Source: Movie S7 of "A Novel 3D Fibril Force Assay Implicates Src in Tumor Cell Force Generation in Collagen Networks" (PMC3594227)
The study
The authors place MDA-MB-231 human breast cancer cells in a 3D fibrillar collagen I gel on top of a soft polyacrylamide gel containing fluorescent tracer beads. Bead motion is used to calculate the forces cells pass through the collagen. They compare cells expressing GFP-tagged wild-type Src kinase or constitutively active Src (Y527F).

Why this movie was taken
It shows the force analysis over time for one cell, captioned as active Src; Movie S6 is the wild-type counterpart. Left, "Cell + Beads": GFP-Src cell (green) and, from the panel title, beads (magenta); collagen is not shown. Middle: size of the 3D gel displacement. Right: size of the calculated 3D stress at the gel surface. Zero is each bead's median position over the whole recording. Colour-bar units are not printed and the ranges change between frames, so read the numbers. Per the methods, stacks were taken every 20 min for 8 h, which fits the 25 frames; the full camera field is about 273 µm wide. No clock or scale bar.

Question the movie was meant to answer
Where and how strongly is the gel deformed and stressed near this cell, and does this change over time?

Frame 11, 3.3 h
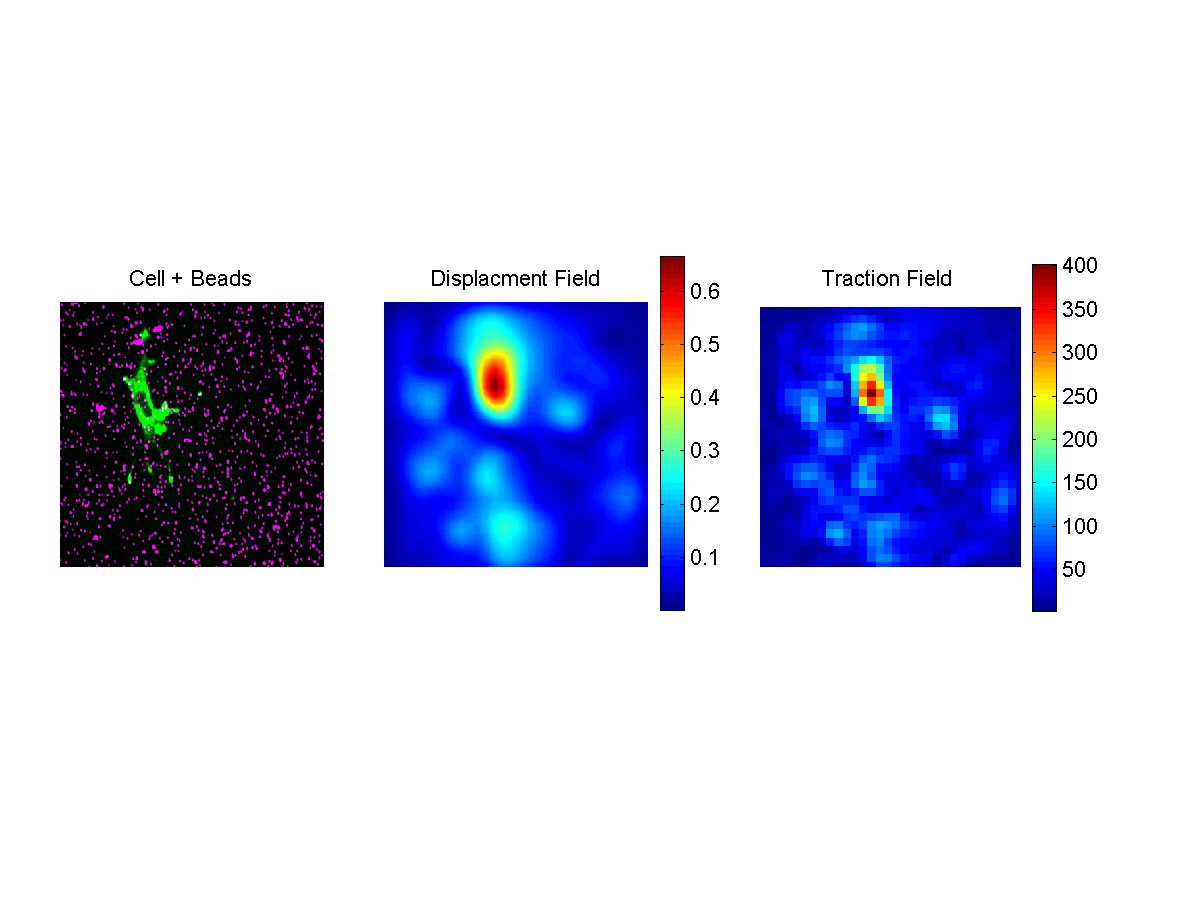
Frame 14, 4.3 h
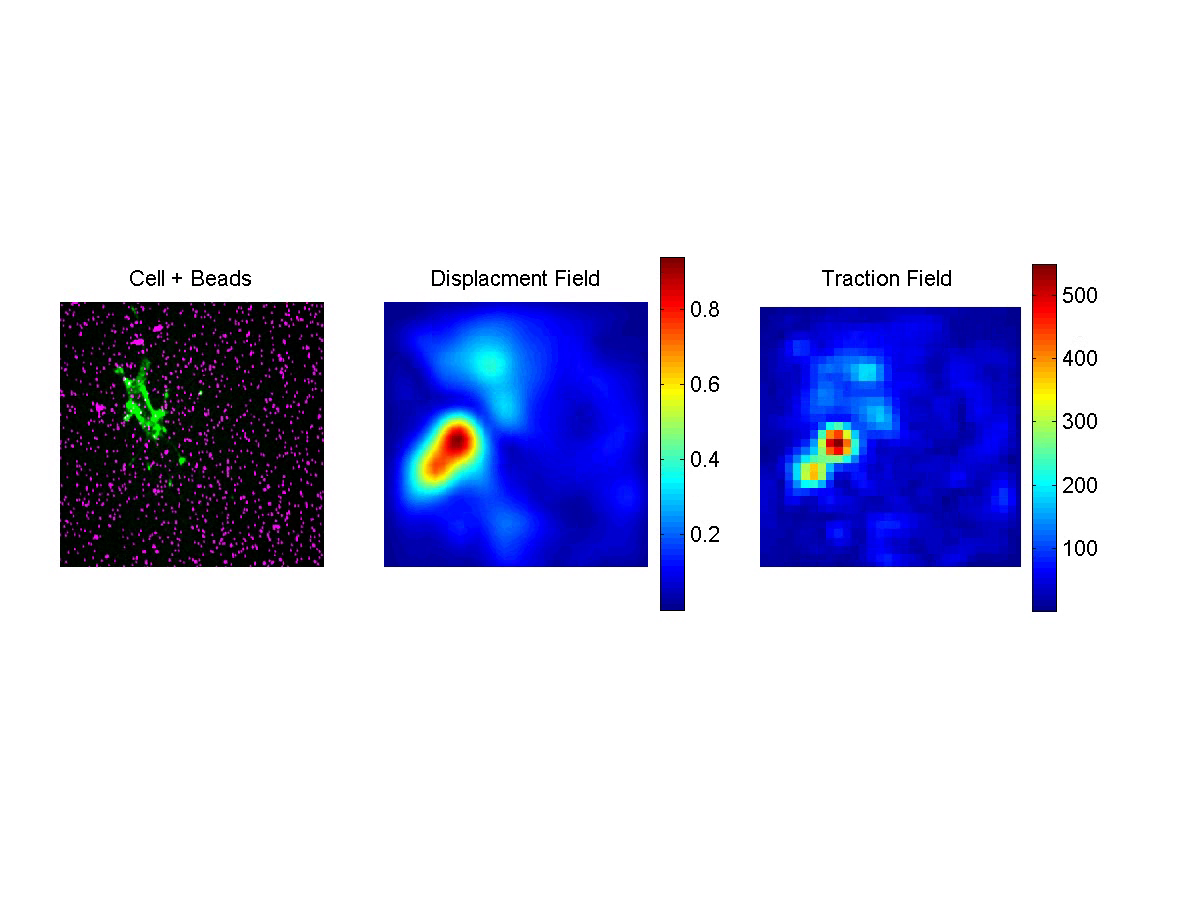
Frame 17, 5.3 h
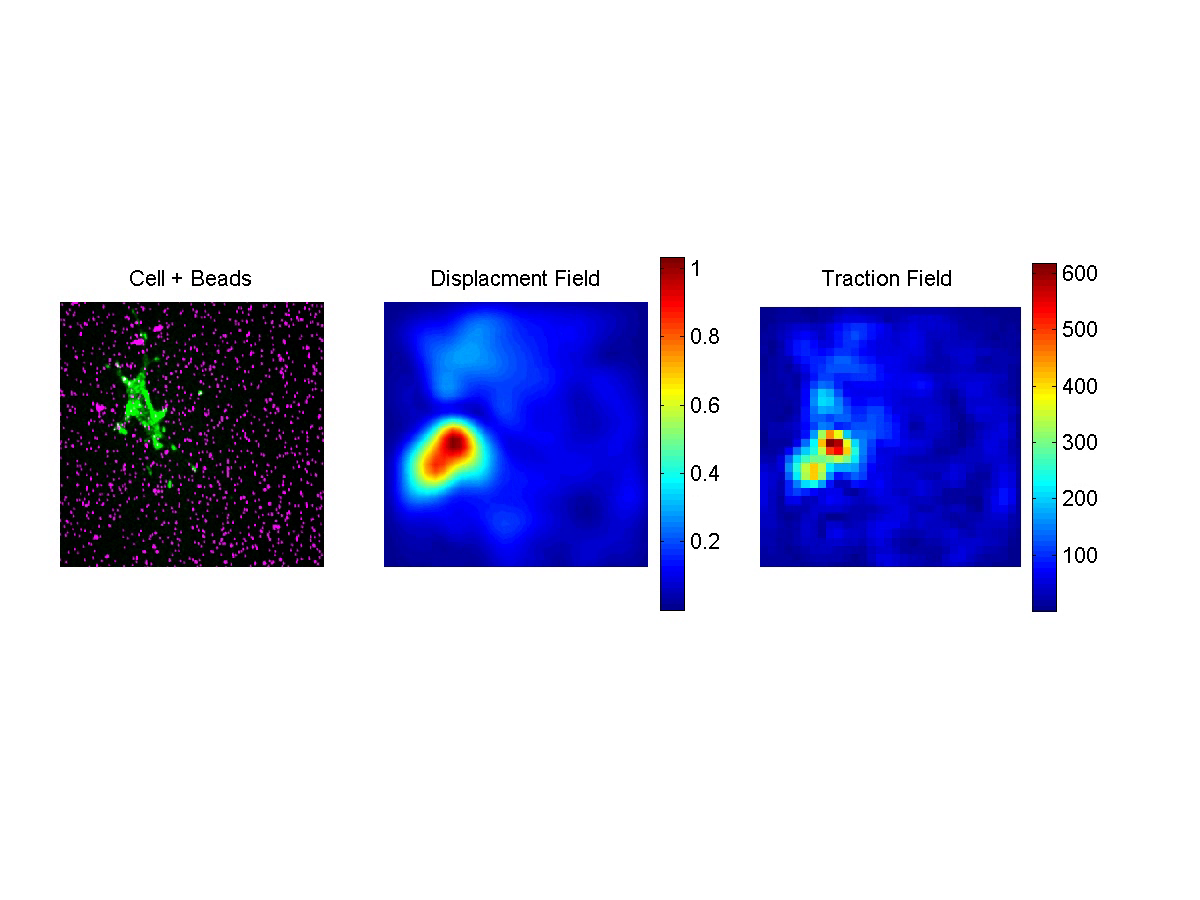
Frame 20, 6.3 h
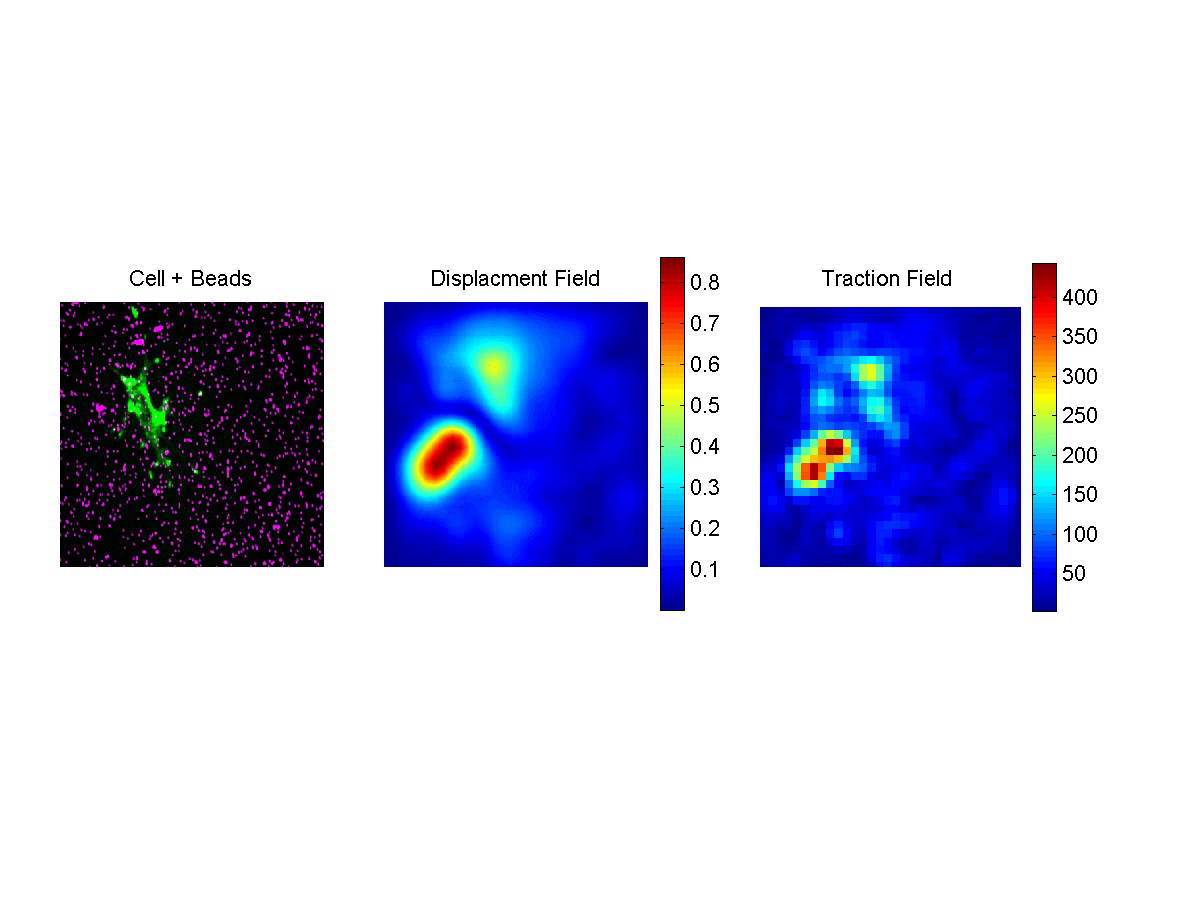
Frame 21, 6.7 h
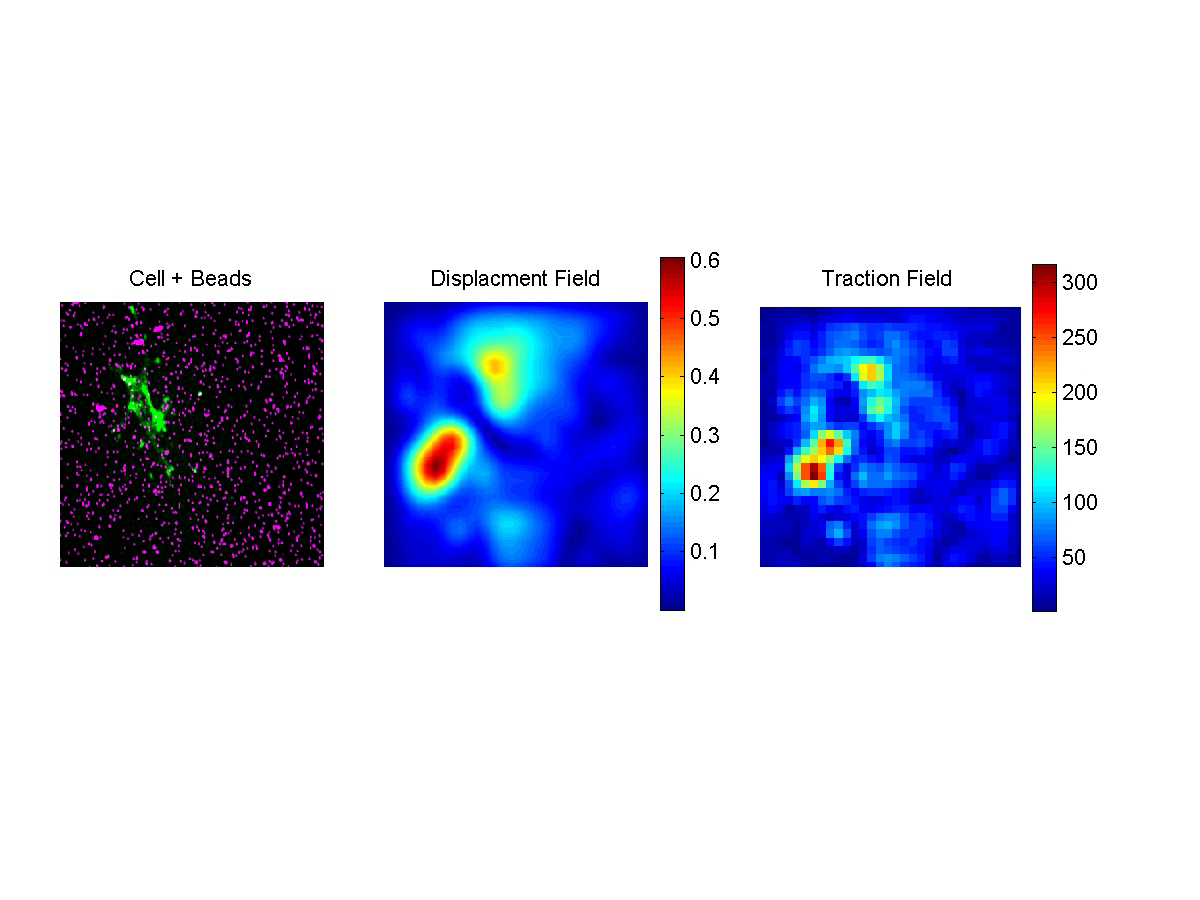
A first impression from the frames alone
A strong one-sided pull has no visible counter-pull. Seen: from 4.3 to 6.3 h nearly all stress lies in one pair (about 550-670 at its peak), whose beads move the same way toward the body, while other sites stay mostly below about 260. The single focus at 8.0 h is also lopsided. Established: a slow cell must exert nearly zero net force. Inference: the balancing force may be spread thinly, be carried in collagen above the gel or to the field edge, be vertical, or be a steady pull hidden by the median. If collagen takes it, the gel reports only part of the cell's force, and the switches could partly be changes in which fibres reach the gel.

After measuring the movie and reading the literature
Colour scaling exaggerates a real one-sided pull
For about two hours this one cell really does pull the gel beneath it mainly from one side, but the colour scale hides weaker, spread-out stress elsewhere that balances an estimated one third to two thirds of the sideways pull; whether the rest is truly missing cannot be told from this movie.

The cell sits a few microns above a soft gel and pulls on it through collagen. From 4.3 to 6.3 h the movie shows one bright pair of spots beside the body and little else. A slow cell cannot exert a net force, so the reader asked where the opposite pull went. The decisive test, a 3D vector sum against a cell-free reference, cannot be run from this movie.

The pair is real in 7 of 7 frames: independently tracked beads move together toward the body by up to about 1 um. But nearly all the stress does not lie there. Each frame is coloured to its own maximum. Read as numbers, the pair holds 23-28% of summed stress, and the broad upper region carries almost as much as the pair above noise. That upper stress was largely present beforehand, so it is not simply a response to the pull. In 4 of 7 frames an upper spot moves visibly toward the pair.

I computed an approximate in-plane force. The pair pulls with about 6.0 nN, the rest opposes with about 3.4, leaving 2.6. Simulated forces on the same beads show that an unbalanced pull would leave about 5.2 nN and a thinly spread counter-pull about 1.2 (scaled). Different measures put the balanced share at one third to two thirds. The remainder speaks against complete balance: in y it lies outside the range of all 12 earlier frames in 6 of 7 episode frames. Yet a drift error of 0.05 um along y would create it.

What could hold the remainder is untested. Seven of 11 upper spots show little in-plane motion for their published 3D displacement, so part is probably vertical (inference), but vertical force cannot balance a sideways pull. Movie S5, the same cell with collagen, shows upper collagen shifting about 0.4 um toward the body. An earlier interval drifts the same way at under half the size, and collagen at the pair does not follow the beads. That is suggestive only.

The wild-type movie also has frames dominated by one focus, so the look is not special to this cell; its net force was not measured. The paper takes the median bead position as zero and reports summed magnitudes. Its Fig. 6, less smoothed, shows an upper focus nearly as strong as the pair. Nearest work finds two-ended contraction and strong vertical stress.

Verdict: a real one-sided pull, exaggerated by colour scaling and magnitude-only maps. In this one cell an in-plane imbalance is possible but unproven.

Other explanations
1. Collagen above the gel carries a substantial share: about 25%. For: in S5, upper collagen shifted on average (+0.39,-0.24) um toward the body, median 0.48 um, against 0.26 um in an earlier interval and 0.15 um far away, with near-zero mean in-plane bead motion there; the y residual exceeds the earlier frames. Against: the earlier interval drifts the same way (+0.16,-0.11), collagen at the pair itself moved (-0.07,+0.29), not with the beads' -0.42, projections mix heights, cell signal was not masked, and collagen stiffness is unknown. One interval, one cell.

2. Steady pull hidden by the median zero: likely contributes. Zero is each bead's median. Bottom beads move slightly away from the body, as relaxation would. Against: changes in force must still balance, approximately, relative to any balanced reference.

3. Drift error: possible. A 0.05 um offset equals the whole residual. Against: frames 1-12 show no y error this large.

4. Vertical balance: rejected as the main answer, because vertical force cannot cancel an in-plane pull.

5. Tracking artefact or single bad bead for the pair: rejected (<5%). Many neighbouring beads move together for about 2 h in independent tracking.

6. Fibre coupling switching on and off: untested.

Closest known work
Nearest: PMC3762859 (opened, passages read; 3D Fourier traction microscopy). Migrating amoeboid cells contract the gel from front and back, and vertical stresses can be as large as in-plane ones. Same: Fourier 3D method, vertical component matters. Differs: cells sit directly on the gel, no collagen layer.

PMC4909212 (opened, passages read): MDA-MB-231 in collagen; elongated cells give a dipole pattern with large fluctuations from collagen heterogeneity and uneven adhesions. Same: cell line and matrix. Differs: no gel layer; no net-force accounting in the passages read.

PMC3316584 (opened, passages read): MDA-MB-231 in collagen; strain energy concentrates at cell poles. Differs: fully embedded cells, strain energy rather than force balance.

PMC5056408 and PMC5225457 (title and abstract opening only): reference-free and two-layer 3D traction microscopy.

Left as new: only an unproven in-plane imbalance in one cell of a collagen-over-gel assay. My searches surfaced no paper on that point; the search covers open-access titles and abstracts only.

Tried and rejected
Bead height from S5 side views: scatter of 1-2 px even in earlier frames, so no vertical reading. First collagen correlation failed on a library error and was rewritten. Frame alignment of S5 to S7 by green-channel correlation was inconsistent (6 frames tried); I used a one-frame offset, supported by matching shapes by eye and 3 of the 6 best matches, so collagen timing is approximate. In-plane fields match the published maps poorly in frames 1-13 and 21-24 (correlation -0.11 to 0.45) but better in frames 14-20 (0.57-0.70) and 25 (0.65), so the 12-frame error range is itself noisy. Setting normal stress or normal displacement to zero made no material difference. No repeated frames. Frame 22 has a raised noise floor (far median 57 against 22-34) and lies outside the episode. Some upper foci had only 2-3 beads and were not scored. S6 net force was not computed; moments cannot be without vertical vectors.

Withdrawn on re-checking: my earlier statement that quiet frames show errors as large as the residual; that holds in x, not in y.

